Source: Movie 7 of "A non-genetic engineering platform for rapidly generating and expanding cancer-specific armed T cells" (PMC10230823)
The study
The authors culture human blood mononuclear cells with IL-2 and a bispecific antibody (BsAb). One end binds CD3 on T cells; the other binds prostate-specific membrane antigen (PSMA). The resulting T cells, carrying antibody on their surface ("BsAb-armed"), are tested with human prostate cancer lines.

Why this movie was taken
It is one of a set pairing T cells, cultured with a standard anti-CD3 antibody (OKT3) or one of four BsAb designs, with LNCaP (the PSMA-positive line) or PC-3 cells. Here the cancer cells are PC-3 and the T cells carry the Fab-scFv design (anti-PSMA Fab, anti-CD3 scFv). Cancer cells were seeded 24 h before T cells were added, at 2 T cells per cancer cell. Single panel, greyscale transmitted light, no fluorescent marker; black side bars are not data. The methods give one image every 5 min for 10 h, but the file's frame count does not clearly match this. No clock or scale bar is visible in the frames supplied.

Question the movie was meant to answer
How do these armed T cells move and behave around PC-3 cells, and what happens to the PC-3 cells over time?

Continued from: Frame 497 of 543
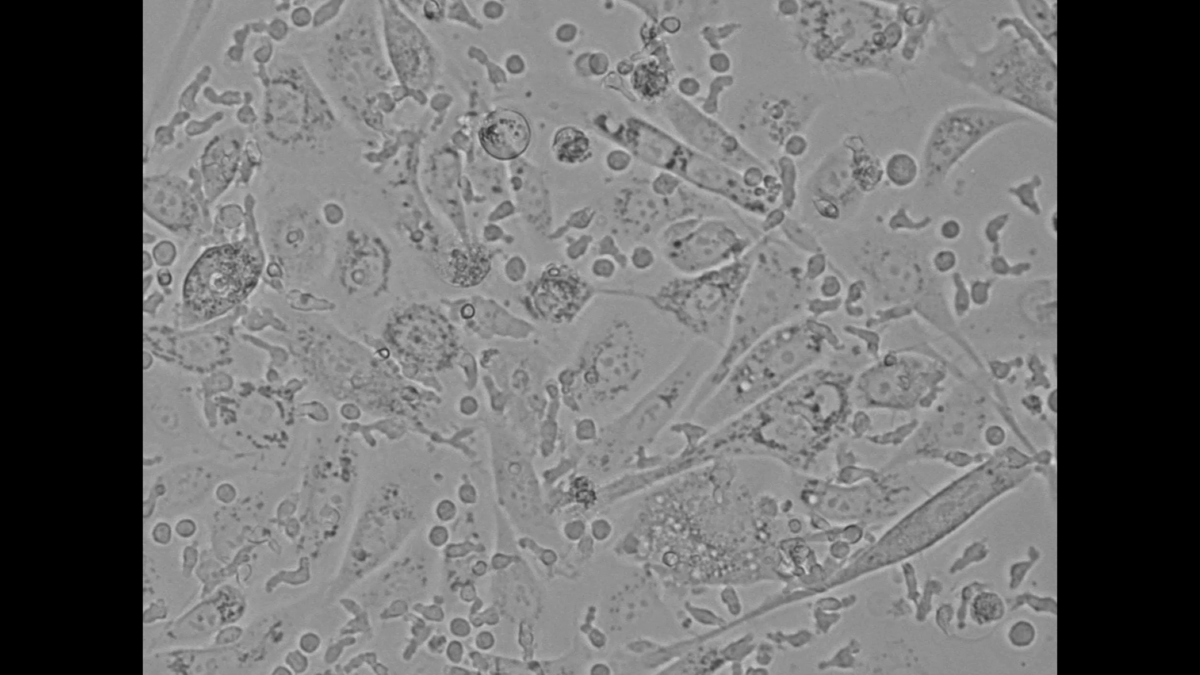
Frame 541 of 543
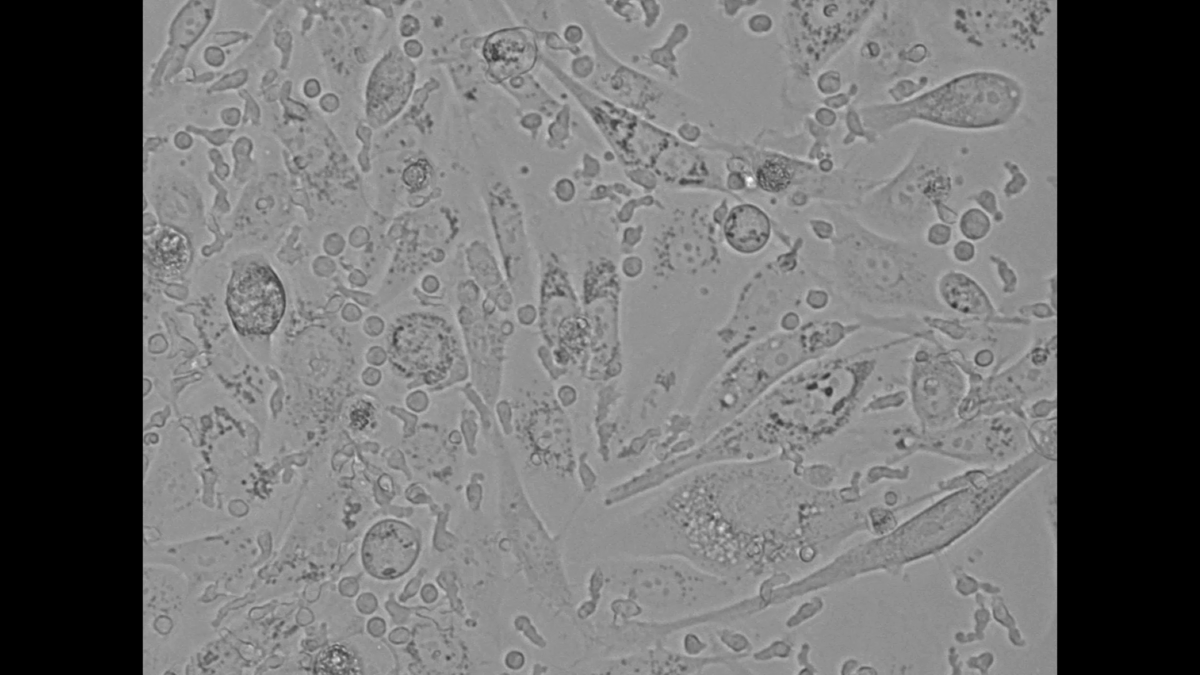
PC-3 cells still recover, fail or stay undecided as the movie ends. The rough, tethered ball I read as possible early apoptosis was reversibly retracted: it elongates by frame 512, shows a nucleus by 519, and lies flat beside its formerly tethered neighbour by 534-541, so its actin and adhesions were intact. A small vesicular body resting on it does no visible harm.

The dense corpse near the top has a wide, faint envelope in some images, most clearly around 520, and none in others. So thin a membrane slips in and out of focus, and its absence by 534 does not show rupture. The ballooned corpse beside it keeps its membrane. A dark-spotted oval cell to the right rounds by 526 and stays a taut sphere through 541, and a clear sphere appears at lower left between 535 and 538; mitosis or swelling could explain either. The large left cell contracts again without breaking up.

T cells remain polarised and mobile among many spread PC-3 cells. Killing therefore looks selective and incomplete, with PSMA dependence untestable here without controls.

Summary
Armed T cells crawl among PC-3 cells, touching many but rarely stopping: from one image to the next only about 5-20% of T-cell positions are still occupied, against 3-9% expected by chance. Elongated T cells rise from about 35-40% to 50-65%, as early clusters loosen by frame 43. PC-3 cells meet different fates under this contact. Some shrink, bleb and fragment, consistent with apoptosis (frames 8-28, 31-43, 46-79, 85-107, 127-154). Others balloon as granular contents separate from a distended membrane, probably through lost volume control (107-121, 128-145, 171-195). Yet cells also round and respread (142-169, 497-541) or divide: paired spheres appear at 211, 235-238, 281, 295, 313 and 442, and furrows or waisted cells are caught at 370, 373-376, 385-388 and 390-396. The deaths I could follow from an intact cell begin before about frame 281; most followed divisions come later. At frame 541 many PC-3 cells are spread and nucleated, alongside corpses and a few rounded cells of uncertain fate. The file holds 181 distinct images, each shown three times: 15 h if the interval was 5 min, which is not confirmed.

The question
The movie answers this partly. It shows clearly that T cells stay motile, contact PC-3 cells repeatedly and form no evident long-lived synapse. Individual PC-3 cells die among them, mostly early, but others survive contact, migrate and divide, and the area covered by cells of either kind grows from about three quarters to over nine tenths of the field, so the T cells do not clear the culture. That fits a line used elsewhere as PSMA-negative (PMC10644396). It does not show what caused the deaths: spontaneous death, alloreactivity and IL-2-driven cytotoxicity all remain possible. Cells entering and leaving the field prevent a reliable death rate, and comparison with LNCaP, unarmed T cells and PC-3 alone is needed.

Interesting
PC-3 rounding is often not death. Some of it is mitosis, even where small blebs first suggested injury; some is reversible contraction (142-169, 411-427, 497-541). Reversible contraction could be ordinary adhesion cycling or repaired sublethal injury; in melanoma cells, perforin damage decays with a half-life near one hour (PMC8410835). Recovery is fairly certain, its cause is not; calcium and caspase reporters, with perforin inhibition, would separate them.

Swollen corpses hold their envelopes for long periods: the central one, once a rounded binucleate cell, swells by about frame 193 and keeps its membrane for some 80 images until it leaves the field by 436. Other envelopes fade and reappear with focus, so rupture is not established. The membrane may reseal or lift from the cortex without tearing; propidium iodide, annexin V and membrane and actin markers would test it.

T cells gather around corpses and stressed cells (253, 310, 403) without consistently killing healthy neighbours. They may be responding to death signals, sticking to debris or lingering after a kill. I have low confidence in which; tracking arrival relative to caspase activation, with adhesion or chemokine-receptor blockade, could tell.

